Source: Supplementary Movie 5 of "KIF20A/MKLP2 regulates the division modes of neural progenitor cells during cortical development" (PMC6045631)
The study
The authors lower or remove KIF20A in progenitor cells of the embryonic mouse cortex, in culture and in the brain, and ask what this does to cell division and to the fate of the daughter cells.

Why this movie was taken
It is one of a set following single living progenitors and their descendants. Cells were dissociated from E13.5 cortices of Dcx-mRFP reporter mice, plated on coated glass and infected with lentivirus carrying either a control shRNA or an shRNA against Kif20a. The movie's own description does not say which was used here; the matching figure legend suggests the Kif20a shRNA. Grey is phase contrast. Red is mRFP driven by the doublecortin promoter, used as a sign of emerging neuronal fate. The GFP that marks shRNA expression is not shown in this movie. Single cropped field; images 12 min apart in a recording of about 48 h. No clock or scale bar is visible in the frames seen.

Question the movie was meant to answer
What do the cells in the field do over time, and does the red reporter appear, in which cells and when?

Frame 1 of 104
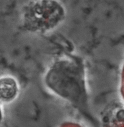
The large spread cell at the centre is probably a cortical progenitor still in interphase: it is attached, tapers into a process at each end, and shows no detectable Dcx-mRFP. In the E13.5 cortex, progenitors divide either to renew themselves or to yield daughters that leave the cycle and become neurons. Those neurons switch on doublecortin, a microtubule-binding protein that supports process growth and migration, so mRFP from its promoter reports emerging neuronal fate, with a lag while the protein is made and matures.

KIF20A is a kinesin known from other cells to work at the central spindle and midbody late in division. Lowering it could therefore block cytokinesis, leaving a binucleate cell, or let division finish but change what the daughters become. Following this cell can distinguish these outcomes, although one lineage without its GFP channel cannot prove the cause.

Neighbours already differ in state. Smooth cell bodies at the edges carry strong mRFP, so the promoter is active in them and the central cell's lack of signal is meaningful. A granular, vacuolated cell near its upper process has only specks of signal, perhaps debris or autofluorescence in a degenerating cell. The small round, refractile cell beside it is loosely attached, and could be unhealthy or rounded for mitosis; one frame cannot say.

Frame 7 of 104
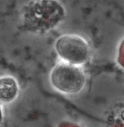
The central cell has entered mitosis and cleaved into two, confirming that it was a cycling progenitor. It keeps a spread or tapered shape for most of the interval while its upper process withdraws and its edge remodels, then becomes a smooth sphere; one 12-minute step later, two rounded daughters of similar size sit side by side. Rounding probably reflects loosened adhesions and a tensed actomyosin cortex, which give the spindle room. The anaphase spindle then positions the contractile ring that pinches the cell.

If Kif20a is lowered here, the remaining protein, or other central-spindle proteins, still allow the furrow to ingress. The daughters could remain joined by a midbody bridge, so abscission is unproven and later fusion remains possible. Neither shows Dcx-mRFP, as expected this early whatever their fate; equal size does not predict equal fate.

The small round cell nearby stays unchanged for about 72 minutes, making mitosis less likely and poor health or weak attachment more plausible.

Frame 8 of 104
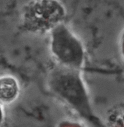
The daughters have left mitosis and respread within one 12-minute step. Both spheres have flattened and elongated away from each other, roughly along the division axis: one reaches the degenerating cell, while the other tapers into a process on the opposite side. As Cdk1 activity falls after anaphase, the cortex probably relaxes while integrin adhesions and actin-driven protrusion return. The speed suggests the cells reused adhesive tracks or retraction fibres left by the mother, as seen in other cell types [PMC7614879], though none can be traced clearly here.

Two denser cell bodies remain distinct, so the furrow has not visibly regressed. The paler zone between them could be overlapping thin margins or a remaining cytoplasmic connection, and no midbody is resolved, so abscission stays open. A thin process links this junction to the mRFP-positive neighbour and is most likely that neighbour's: in the companion fluorescence recording of this field, a process lying here one frame earlier carries mRFP like the neighbour's, which the daughters lack. Neither daughter shows Dcx-mRFP, and their tapered shape does not yet indicate neuronal fate, since the mother had it too.

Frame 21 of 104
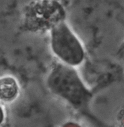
The two daughters are settling into interphase as separate cells and already behave differently. Within about 24 minutes a sharp, bright boundary replaces the pale zone between them, and it persists for the rest of this roughly 2.6-hour interval. Furrow regression into one binucleate cell therefore looks increasingly unlikely, although a thin midbody bridge could still go unseen.

The upper daughter stays compact and smooth, tapering toward the degenerating cell. Its sister is flatter and repeatedly rebuilds its far end: the single taper shortens, then two branches form with a thin, curved sheet between them. Such turnover probably reflects Rac-driven actin protrusion competing with myosin contraction, with microtubules supporting the branches that last. Dark spots in its body may be nucleoli re-forming.

The labelled neighbour's process probes the lower daughter's edge at first, then leaves it within 24 minutes. Later the neighbour reaches back toward the side branch, so part of what lies there may be its own. Neither daughter shows Dcx-mRFP, so their different shapes do not yet indicate different fates.

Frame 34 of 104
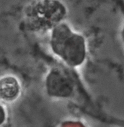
The upper daughter probably begins to switch on the doublecortin promoter near the end of these 2.6 hours, about 5 hours after division. The tint in this overlay is barely visible, but the companion fluorescence recording shows her mRFP climbing out of the background while her sister's is still marginal. Because mRFP must be made and mature, transcription probably began earlier.

The daughters remain separate cells, with a distinct boundary between them, and both reshape without dividing again. The lower daughter tests and abandons its side branch: it thins to a thread, ends in a growth-cone-like swelling, then is lost. The opposite process is the more stable, and within about 24 minutes late in the interval the cell body contracts into a compact polygon beside it. Actomyosin pulling in the margin while microtubules stabilise the remaining process would explain this. Another dark process approaches the junction from the degenerating cell's side, but its owner is unclear.

The upper daughter loses its taper and becomes broader and two-lobed, with an internal edge that could be a thick perinuclear region or an overlapping fold. Phase-bright vacuoles appear briefly in both daughters, probably macropinosomes taking up medium. An mRFP-positive structure, probably a passing neuron's process, crosses nearby.

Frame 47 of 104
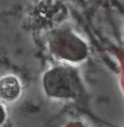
The upper daughter's doublecortin promoter is probably on: her mRFP keeps rising through these 2.6 hours, about 5.5 to 8 hours after division. The tint fills the thick cell body, as expected of soluble reporter, and precedes contact by the neighbouring neuron's processes, so overlap is unlikely to explain it. Its flicker, including one near-fade, is largely shared with the sister and the degenerating cell's specks, so it is mostly imaging rather than promoter activity.

The lower daughter looks unlabelled here, but only because the overlay cuts off the faintest signal. In the companion fluorescence recording her mRFP also leaves the background from about 6 hours after division, at roughly half her sister's level relative to GFP, while empty medium beside her stays dark. The sisters therefore seem to differ in rate as much as in onset.

The upper daughter also loses its two lobes, becoming a smooth ovoid with a thin margin toward the degenerating cell. For two frames, a labelled process that appears to come from her crosses the lower daughter and emerges on the far side, then withdraws. The lower daughter spreads and shows nucleolus-like spots. The mRFP-positive neuron entering alongside touches the upper daughter with exploratory processes, then withdraws them.

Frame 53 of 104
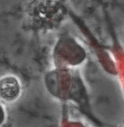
The upper daughter sends a thick process across her sister and keeps her Dcx-mRFP throughout these 72 minutes, strengthening the case that her doublecortin promoter is on. The tint dips slightly early, then fills the body more evenly as the cell shortens from an ovoid into a teardrop tapering toward the degenerating cell.

The labelled strip over or under the lower daughter is most likely this process. It meets the upper daughter's body, and in the companion fluorescence recording its balance of mRFP to GFP matches hers rather than that of the lower daughter or the cell below, whose GFP dominates. By the end it widens into a spindle-shaped swelling. Such swellings in migrating neurons can carry organelles or precede the nucleus, but none is resolved here. A separate labelled spot that appears first beside the cell below has a different balance and probably belongs to another process.

The lower daughter's cytoplasm looks unlabelled on both sides of the strip, although a faint signal below this overlay's cut-off persists there. She rebuilds a thick trailing process. Alongside, the bipolar neuron's mRFP becomes clearer in its soma and leading process.

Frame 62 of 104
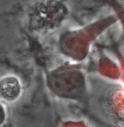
The upper daughter is now behaving like a young neuron, keeping its Dcx-mRFP while it swaps one thick process for another. In the first half hour a labelled process runs from its body over its sister; by 48 minutes it has withdrawn and the body is compact. Within the next 24 minutes a broad, tapering process extends the opposite way, past the bipolar neuron, and then persists. Actomyosin contraction probably retracts one process while microtubules, perhaps stabilised by doublecortin, support the other.

The lower daughter now shows faint, patchy mRFP in this overlay too, from roughly 10 hours after division, and it remains after that overlap ends. The signal flickers between frames, but in the companion recording her GFP flickers with it and mRFP relative to GFP keeps rising, to about two-thirds of her sister's. Both sisters are therefore probably turning neuronal at different rates, although other labelled processes touch her edge.

The bipolar neuron's soma brightens and develops puncta, possibly reporter accumulating in lysosomes, as its long process withdraws.

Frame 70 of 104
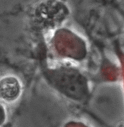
The upper daughter abandons the process it had committed to, so that polarity was provisional. The broad, Dcx-mRFP-filled process holds for about 48 minutes, then collapses into the body within roughly one 12-minute step, leaving a thin thread that is later lost. Loss of distal adhesion followed by actomyosin contraction probably explains so fast a withdrawal. The cell becomes nearly round, then ovoid, without dividing, so this looks like retraction rather than mitotic entry. Its mRFP persists; the brief brightening could simply reflect a thicker cell body.

The lower daughter does the reverse. Its body elongates into a process toward the degenerating cell, whose tip twice spreads into a fan of filopodia-like spikes, suggesting actin-driven exploration. The dark process I could not assign earlier now appears continuous with this daughter. Her mRFP seems to fade, return and fade again, but her sister and the degenerating cell's specks flicker with it, and in the companion recording so does her GFP. Relative to GFP her reporter stays nearly constant, so the promoter has not switched off. Growth-cone-like behaviour alone does not establish neuronal fate.

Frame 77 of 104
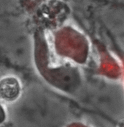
The lower daughter is committing to one direction: its process toward the degenerating cell thickens into a smooth, broad arm while the opposite end of the body retracts, leaving a crescent-shaped cell. The arm probably does not stop at the degenerating cell. In the last half hour a faintly mRFP-positive, growth-cone-like patch appears beyond it, and the companion fluorescence recording shows a thin labelled strand joining this patch to the arm. Stable microtubules and fresh adhesions in the arm, with actomyosin contraction at the rear, would explain this.

Its sister stays an ovoid filled with Dcx-mRFP but probes briefly. A labelled extension reaches sideways across the arm, then about 24 minutes later a thin labelled strand runs over or under the lower daughter. Short-lived spikes beyond these crossings may be its tips, although the lower daughter could have made them. All are gone within a further 24 minutes, as is a phase-bright vacuole at the upper daughter's edge, probably a macropinosome.

Some mRFP I placed in the lower daughter's process was therefore probably her sister's crossing over it. Yet a weak, more even tint remains in her arm and adjoining body after the overlap ends, which fits reporter of her own.

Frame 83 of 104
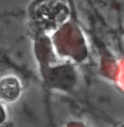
The lower daughter is reshaping the arm I called committed: its cytoplasm gathers into a swelling next to the degenerating cell, and by the end a narrower neck joins this to the cell body. The companion recording still shows a thin labelled process running on past the degenerating cell, so the swelling probably lies along a longer leading process. The nucleolus-like dark spots stay in the body, so the nucleus probably has not moved forward. Migrating neurons can form such swellings ahead of the nucleus, but local contraction of the arm would look similar. A weak Dcx-mRFP tint persists in the swelling, clear of her sister across a bright gap, so it is probably her own.

Her sister, still filled with Dcx-mRFP, probes past the lower daughter's edge for about 36 minutes, at one point as short branches, then withdraws and tapers toward the degenerating cell. Its polarity is still provisional.

The bipolar neuron's mRFP puncta scatter and regroup between frames, which favours mobile vesicles such as lysosomes over fixed aggregates. A much brighter mRFP-positive cell moves against it, so overlap complicates its later signal.

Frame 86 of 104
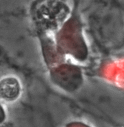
The lower daughter abandons its stretched, crescent shape and pulls itself together. Her rear becomes smooth, and the swelling shifts back from the degenerating cell toward the body while the neck broadens until the gap between them nearly closes. Actomyosin contraction after loss of adhesion probably drives this, so the swelling did not lead a nuclear advance. The thin process that lay under her body at the start was probably not hers: in the companion recording it carries GFP but almost no mRFP along its free length, unlike her, and it leaves within one 12-minute step. A short protrusion toward the bright neighbour appears and retracts.

Dcx-mRFP now looks clearer in the swelling and, by the end, in the near half of the body around the nucleolus-like spots. This fits reporter of her own, but soluble reporter should not stop halfway across a cell. Her labelled sister also closes the gap and meets the swelling, and a thin process of the bright neighbour appears to cross the same boundary, so overlap could supply some of this signal.

The upper daughter keeps its mRFP and its taper. The very bright cell slides over the bipolar neuron's position, whose puncta can no longer be followed.

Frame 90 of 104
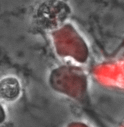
The lower daughter reverses her polarity while Dcx-mRFP fills her body, making it likely that the reporter is her own. Her swelling and arm lose their hold beside the degenerating cell and collapse into the body, mostly within one 12-minute step. Just before this a corner of the body is drawn out toward a neighbour's growth cone, which the companion recording shows to be rich in GFP and poor in mRFP; the contact is then lost. The body rounds without dividing, then tapers the opposite way into a dark process. Adhesion loss and actomyosin contraction would explain the rapid collapse. Faint strands already lay along the new direction, so she may be reusing a track or an older process.

A gap opens between the sisters before the collapse, yet mRFP stays in the lower daughter and spreads through her body. This weakens my overlap explanation. The tint moves from the arm side to the side facing the new process, while the area with nucleolus-like spots stays paler, perhaps because labelled cytoplasm shifts around the nucleus.

The upper daughter keeps its mRFP but shortens into a blunt ovoid. The bright neighbour's tip reaches the lower daughter, so a labelled strip at that edge may be its process.

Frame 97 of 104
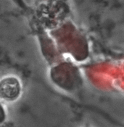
The lower daughter reverses polarity again and now probably moves cytoplasm toward the degenerating cell. For about 36 minutes she stays tapered into the opposite dark process. Within the next 24 minutes she lets go of it and rounds up, and an arm appears beside her sister, then widens and reaches the degenerating cell as her own body shrinks. Release at one end with renewed adhesion at the other, driven by actomyosin, would explain this. The process she left stays in place, so it was probably a track or another cell's process.

Dcx-mRFP extends through the arm and persists weakly in her body, as expected of soluble reporter moving with cytoplasm. However, the arm blurs into her labelled sister near its base, so some overlap remains possible. Signal dims in several cells together late on, arguing against promoter shutdown. The upper daughter changes little.

The bright neighbour presses a broad front against the lower daughter, then rounds back as she moves away; this brief contact need not have caused her reversal.

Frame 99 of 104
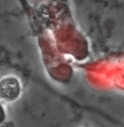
The lower daughter keeps moving her contents toward the degenerating cell. Her rear lets go first: the body rounds up within 12 minutes, then shrinks to a smooth cap, while the arm beside her sister widens and fills. Loss of rear adhesion with actomyosin contraction would push cytoplasm forward this way. No nucleus is resolved, so its translocation is unproven, and the sharp edge between cap and arm could be a fold or an overlap.

Dcx-mRFP now fills both cap and arm. The cap lies clear of her sister, so this signal is most likely her own, which supports promoter activity in both sisters. The brightening itself says little, because her sister, the bright neighbour and the degenerating cell's specks rise together, reversing the earlier shared dimming.

The upper daughter's end blurs into the degenerating cell, perhaps extending over or under it. The bright neighbour keeps a thin bridge toward the junction between the sisters as a gap opens below it, so some contact probably remains.

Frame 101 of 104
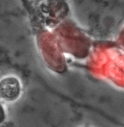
The lower daughter completes her shift toward the degenerating cell and becomes a single compact ovoid beside her sister. Her rear cap holds, slightly broader, for 12 minutes. In the next 12-minute step it merges with the arm, their sharp boundary vanishes and the rear edge moves forward. Pause followed by a fast advance fits actomyosin tension building until rear adhesions give way. Nuclear movement could have contributed, but no nucleus is resolved. Dcx-mRFP now fills the ovoid evenly, right to the edge away from her sister, at a level like her sister's. This strengthens the case that both daughters express the reporter, the lower one having accumulated it more slowly, although it does not show that either has permanently left the cycle.

The upper daughter broadens toward the bright neighbour, which shifts its front up against her. A labelled process now links her corner to another positive cell, but its owner is unclear. The neighbour's bridge toward the sisters' junction persists as a thin, weakly labelled thread, so contact with the lower daughter is doubtful.

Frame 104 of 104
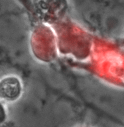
The lower daughter rounds up at her new site beside the degenerating cell, and the movie ends with both sisters undivided and Dcx-mRFP-positive, about 19 hours after their mother's division. Her rear end shortens mostly in the first 12 minutes, probably by actomyosin contraction after losing adhesion. The contact between the sisters blurs, then opens in the last step into a bright, continuous cleft. Reporter fills her body across that cleft, so overlap no longer explains it. Two separate bodies argue against failed cytokinesis, and two labelled sisters fit a division yielding two neuronally directed daughters. The companion recording shows GFP in the mother and in both daughters, so the lineage carried the shRNA construct, but without a matched control the outcome cannot be credited to Kif20a loss.

The upper daughter's mRFP dips and recovers; her GFP dips with it, so a shift in focus or thickness is more likely than reporter loss. The bright ring appearing at her outer edge could be a vesicle or an overlapping process. The bright neighbour's bridge thickens and gains mRFP, so it probably belongs to that cell. A dark, unlabelled process appears where the lower daughter withdrew; its owner is unclear.

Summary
Cortical progenitors divide to make more progenitors or neurons, and doublecortin promoter activity reports the neuronal path. Here an mRFP-negative progenitor rounded up and cleaved into two similar-sized daughters by about 1.2 h. They respread within 12 minutes and stayed separate, so the furrow held, although abscission itself was not resolved. The upper daughter's Dcx-mRFP began to rise about 4.5–5 h after division (movie time about 6 h) and kept rising. Her sister's followed from about 6 h after division but climbed more slowly: it stayed below this overlay's cut-off until about 10 h after division and was unmistakable, clear of overlap, by about 20 h of movie time. Both repeatedly extended and withdrew processes, probably through actin protrusion, microtubule support and actomyosin contraction. Between about 18 and 20.6 h, the lower daughter left her site and rounded up between her sister and the degenerating cell. Neither divided again. These times assume 12 minutes per frame; 104 frames then cover only 20.6 h of the roughly 48 h recording.

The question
The movie shows one progenitor dividing once (frame 7) and both daughters becoming reporter-positive. Onset comes from the companion GFP and RFP recording of the same field, which lacks the overlay's cut-off: the upper daughter leaves the background at about frames 30–32, the lower at about 36–38. In this overlay the upper is faint by 34–38 and clear by 47–51; the lower is faint from 56–57, spreads through her body at 88–90, and is clear of overlap at 101–104. Frame-to-frame flicker is largely shared by both sisters and by GFP, so it is mostly imaging. Some neighbours carried mRFP from frame 1, and a much brighter cell moved in late. True promoter onset is earlier, because mRFP must be made and mature. Two labelled daughters undivided for 19 h fit a neurogenic division: in the other lineages of this set, unlabelled daughters divided again about 14 and 16 h after birth. Permanent cell-cycle exit is still unproven. The companion recording shows GFP in the mother and both daughters, so they carried the shRNA construct. Related work reports that Kif20a loss shifts progenitors toward differentiating divisions without obvious cytokinesis failure [PMC8113472]; this lineage agrees, but one lineage without a matched control cannot test Kif20a's role.

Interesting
First, the sisters began to gain Dcx-mRFP within roughly one to two hours of each other but at different rates: relative to GFP, the lower reached the same level about 2.5 h later at first and about 4 h later further on, then nearly caught up. Unequal inheritance of fate factors, different cell-cycle exit times or noisy promoter output could each do this. I am fairly sure of the order, less of the cause. Tracking many sister pairs with a fast-maturing reporter and a FUCCI cell-cycle sensor would test it.

Second, both daughters repeatedly abandoned established processes, even after they were labelled. Neuronal promoter activity may therefore precede stable polarity. The withdrawals are clear; the link to fate is a guess. Imaging labelled microtubules and actin, with mild myosin inhibition, in control and Kif20a-depleted cells could separate maturation from altered cytoskeletal control or poor adhesion.

Third, the lower daughter ended beside both her sister and the degenerating cell. For much of the last third of the movie, a thin labelled process that probably belonged to her ran on past the degenerating cell, so she may have been following her own leading process rather than stopping at a target. Residual attachment, released cues, chance or substrate tracks remain possible; confidence is low. Midbody and membrane labels, sparse plating, and statistics on many pairs could distinguish these.

